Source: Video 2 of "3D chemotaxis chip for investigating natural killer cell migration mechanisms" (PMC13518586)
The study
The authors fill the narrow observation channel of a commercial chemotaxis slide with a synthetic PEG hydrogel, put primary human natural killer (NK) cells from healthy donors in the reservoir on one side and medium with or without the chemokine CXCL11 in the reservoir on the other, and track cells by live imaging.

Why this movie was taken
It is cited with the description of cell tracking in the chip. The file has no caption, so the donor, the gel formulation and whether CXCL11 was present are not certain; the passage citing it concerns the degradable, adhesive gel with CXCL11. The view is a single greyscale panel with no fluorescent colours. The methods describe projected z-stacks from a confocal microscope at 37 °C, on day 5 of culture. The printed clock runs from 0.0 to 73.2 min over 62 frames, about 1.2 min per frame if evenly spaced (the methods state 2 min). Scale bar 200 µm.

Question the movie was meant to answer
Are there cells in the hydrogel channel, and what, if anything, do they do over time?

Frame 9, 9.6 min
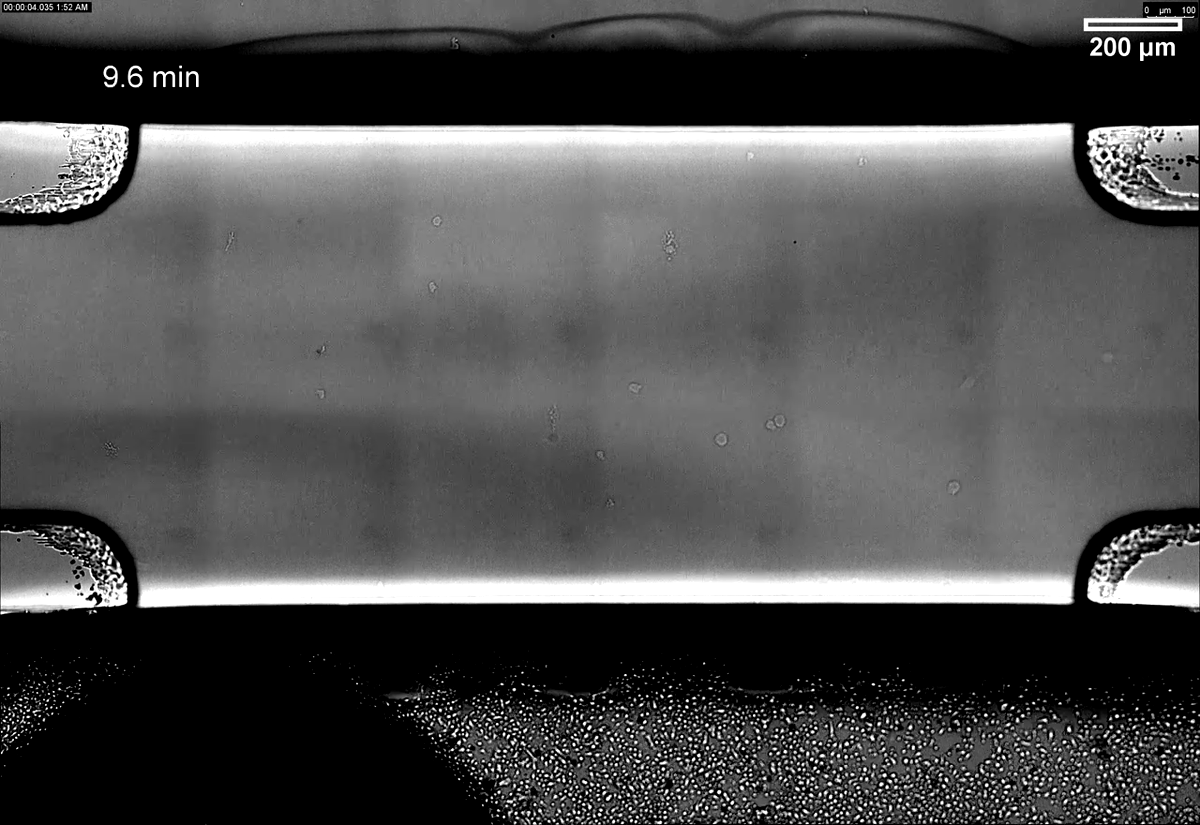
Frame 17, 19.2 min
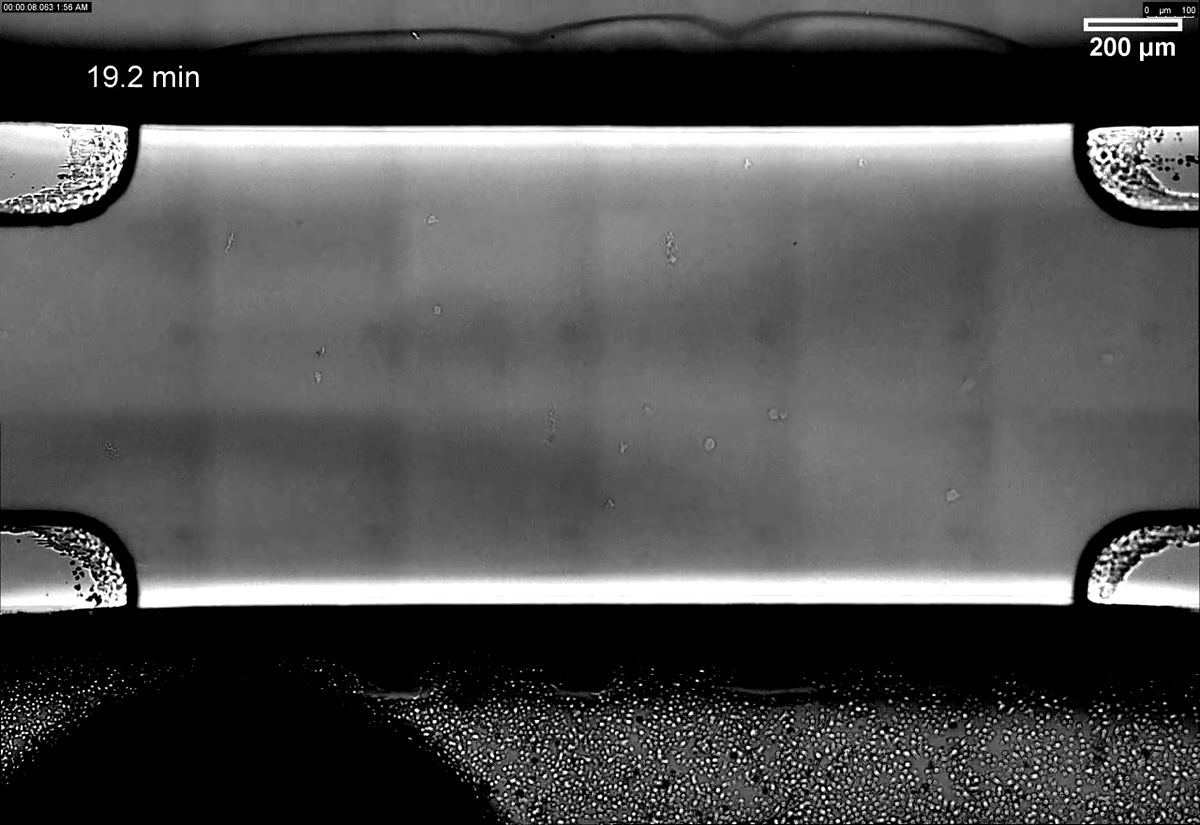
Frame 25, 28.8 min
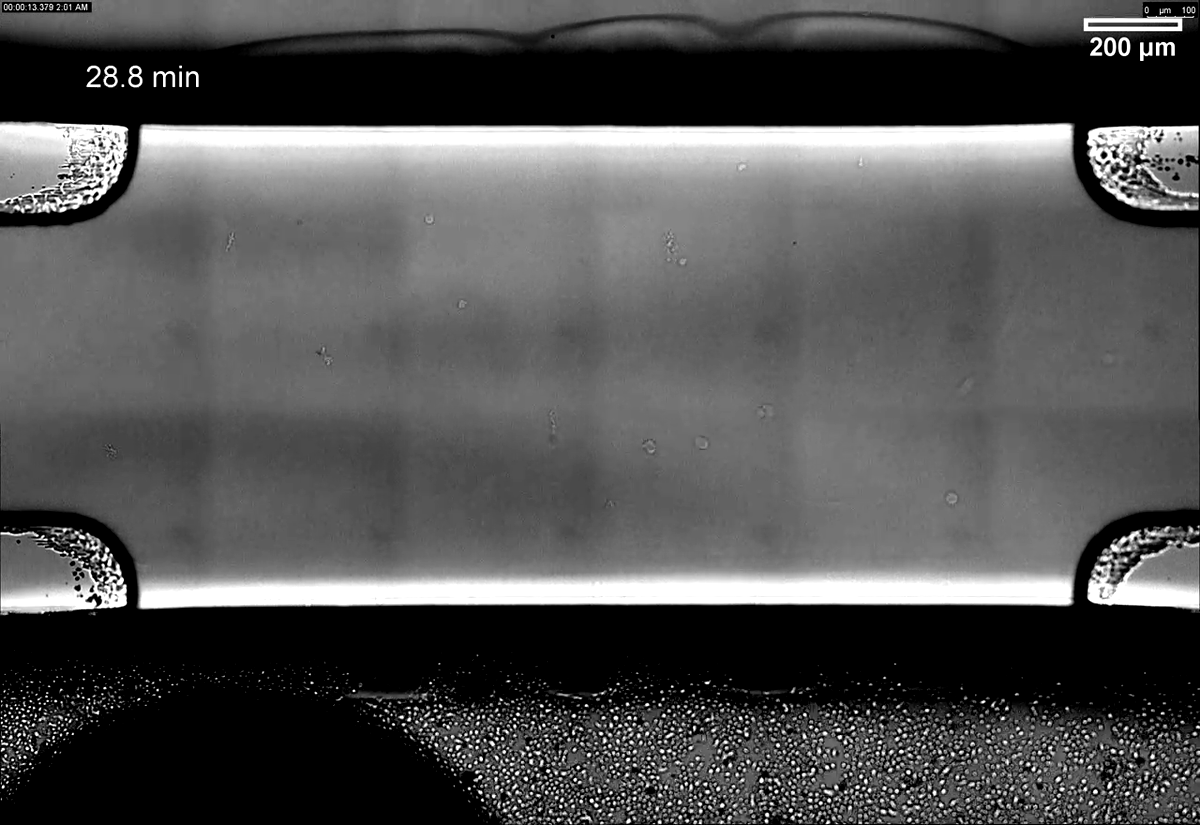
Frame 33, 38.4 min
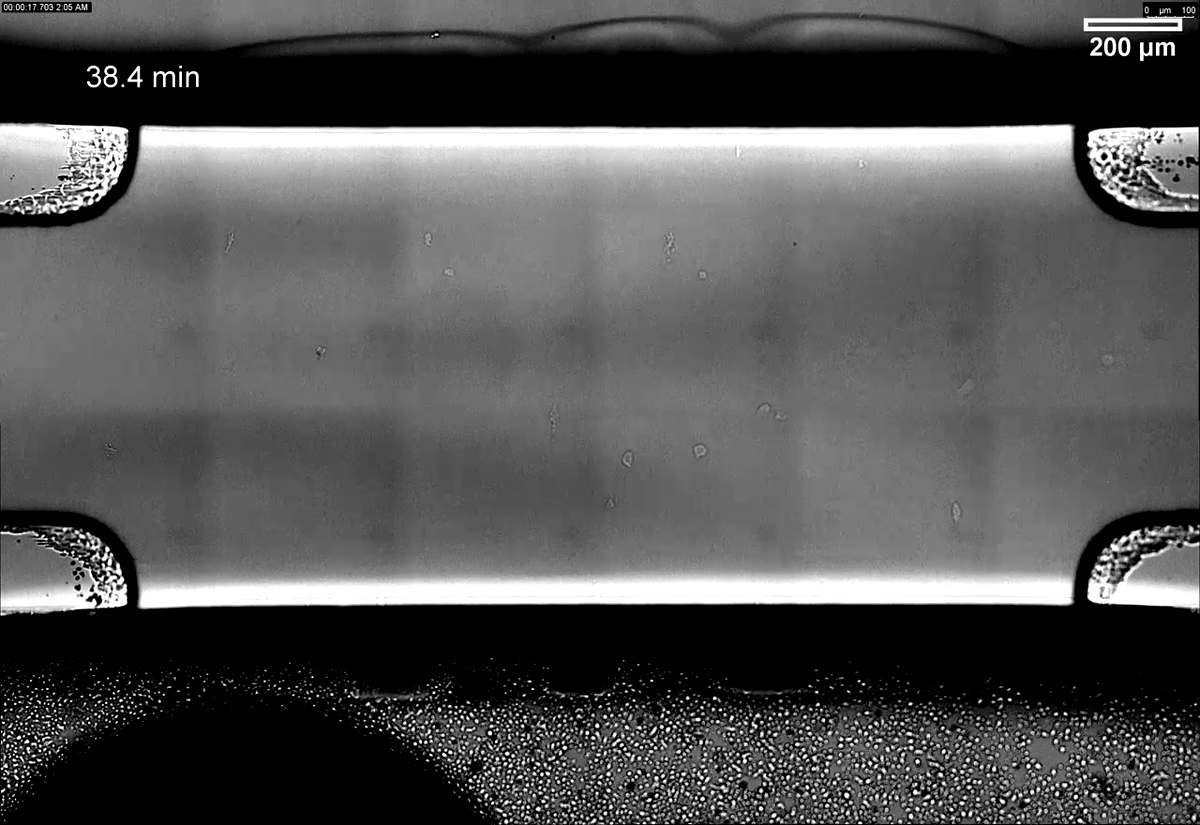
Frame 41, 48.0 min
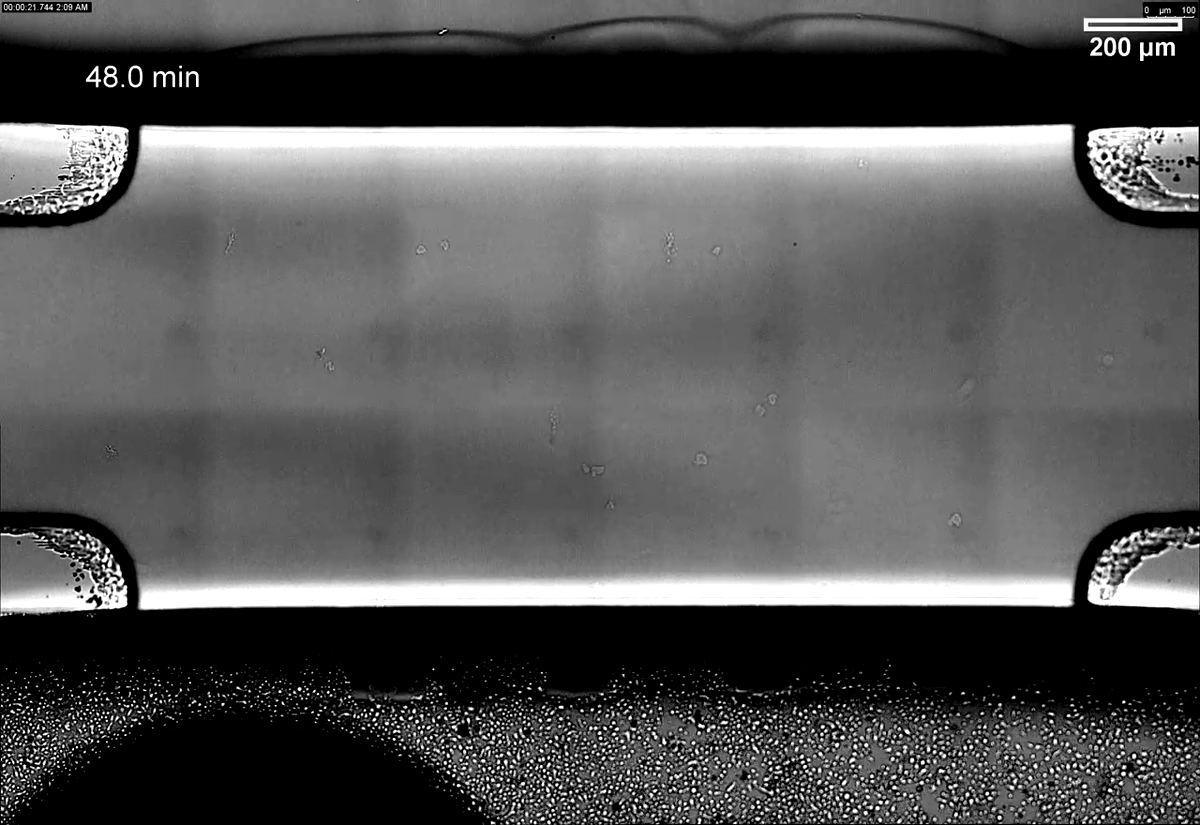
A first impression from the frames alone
One cell crawls almost straight to a fixed dark body, stays in contact, then backs out along nearly the same path. Seen: the cell is first distinct about 110 µm from the dark body, on its loaded-reservoir side. It closes the gap almost monotonically until about frame 25, with little sideways deviation. It stays wrapped against the body until about frame 37, then leaves back toward the loaded reservoir. For roughly the first 80 µm of the return it runs within about one cell width of its inbound line, then veers off along the channel by frame 61. The notes record the contact and departure, but not the straight approach or the near-retrace. Inference: the straight run could be attraction to a dying cell or debris, with the dwell as NK-type inspection. The near-retrace could mean the cell follows a tunnel it opened or a gap already in the gel, with the dark body as a dead end. Chance cannot be excluded for one cell.

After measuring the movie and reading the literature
Immune cell visits a speck, then turns back
One human natural killer cell in a gel crawled almost straight to a fixed speck, moved around it for several minutes and went back roughly the way it came, a single visit that blind crawling could also produce.

Two limits come first: depth, gel structure, viability and the speck's identity were not recorded, and no independent movie exists, since Video1 is a crop of the same chamber. Cause is therefore untested.

What is seen, in 1 of 9 usable track segments: a natural killer cell approaches a fixed dark speck, moves around it and leaves. It closes from 108 to 25 µm between frames 4 and 25, nearer at 21 of 21 steps, with at most 11 µm of sideways deviation. In contact it passes beneath, left of, over and across the speck, then leaves at lower right near frame 38. The speck stays put and remains.

Two details change. The cell does not arrive at frame 4; it becomes visible as focus settles. The return is a loose retrace, averaging 13.6 µm from the inbound line over frames 38-56 and then diverging. That is within a cell width, on a one-sided offset.

Was it drawn to the speck? Compared with all blind walks built from the other cells' movements, its steering is unusual (P 0.015), as is its straightness (P 0.04). That favours attraction. But a reader notices only cells that arrive, and among blind walks that arrive, 31% are as target-directed and 10% as straight. Six turns also give little power against weak attraction. The retrace is matched by about 9% of rotated or simulated returns, and another cell makes a U-turn with no object there. I favour a chance encounter, at about 60%, without excluding attraction, a gel gap or overlap at different depths in a projected 70 µm gel.

The better lead is that 3 of 9 segments touch clear fixed objects, more than random relocation gives (P 0.003-0.04 at radii of 12-25 µm; 2 of 9 and P 0.017-0.10 with only the strongest objects). Against it: a looser list showed nothing, one contact is a starting position, and all criteria were chosen after looking.

The paper's text and supplements do not describe the visit; main figures were unavailable. The nearest opened paper suggests that NK cells in collagen find tumour targets by chance and leave quickly; scanning around targets is also known. What remains new is one visit to an unidentified speck in PEG gel.

A practical warning: the burnt-in clock spans about 33 min, the label 72 min, and the Methods state 2 min per frame, so speeds are uncertain two- to four-fold.

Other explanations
1. Attraction to a dying cell or debris (about 17%). For: steering p 0.015 and straightness p 0.04 when arrival is not conditioned on. Against: p 0.31 and 0.10 once only arriving walks are compared; an upward run would also fit a CXCL11 gradient from the upper reservoir, if present (inference; condition not stated). Identity of the body untested.
2. Re-use of a cell-made tunnel or gel gap (about 10%). For: return within a cell width for most of the way; two cells elsewhere follow overlapping routes. Against: sustained offset, overlap p about 0.09, no visible track, later divergence. Gel structure not imaged.
3. NK-type scanning during contact: compatible with any of these. IL-2-activated NK cells scan around target cells, but steric steering around an obstacle looks the same, so untested.
4. Different depths, overlap only (about 10%). The gel is 70 µm thick and stacks are projected. Against: the cell outline bends around the body and its course changes there. Not resolvable.
5. Drift, stitching or splice artefact: rejected for the motion; frame 62 is a repeat.

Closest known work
Nearest: PMC8298713 (opened, passages). Human NK cells in 3D collagen, with a statistic to tell chemotactic from blind approach; authors speculate that NK cells find wild-type tumour cells only by chance but leave quickly after a close encounter. Same: approach, contact, departure, and the same question. Differs: collagen, live K562 targets, many tracks.
PMC3945532 (opened, passages): IL-2-activated NK cells show motile scanning in 25% of conjugates. Differs: microwells, live targets, longer contacts (65 min mean conjugation).
PMC6650390 (opened, passages): NK cells in collagen contact and kill targets. No retrace in the passages read.
PMC10980809 (abstract only): cells may use tracks they make or existing gel structure.
Left as new: only that a visit was to an unidentified non-motile speck in a synthetic PEG gel, with a loose retrace, in one cell. No paper on that was found in searches limited to open titles and abstracts.

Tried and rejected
Drift or splice as the cause of motion: rejected. Arrival at frame 4: rejected. Pushing or uptake of the body: rejected. Video1 as replicate: rejected, same chamber. First relocation test with a noise-level object list found no enrichment; repeated with clear objects, so the result depends on that list. My first reading of the steering test as 'no clear steering' was wrong: against unselected blind walks, mean p 0.247 is unusual (P 0.015); it becomes ordinary (P 0.31) only among walks that arrive.

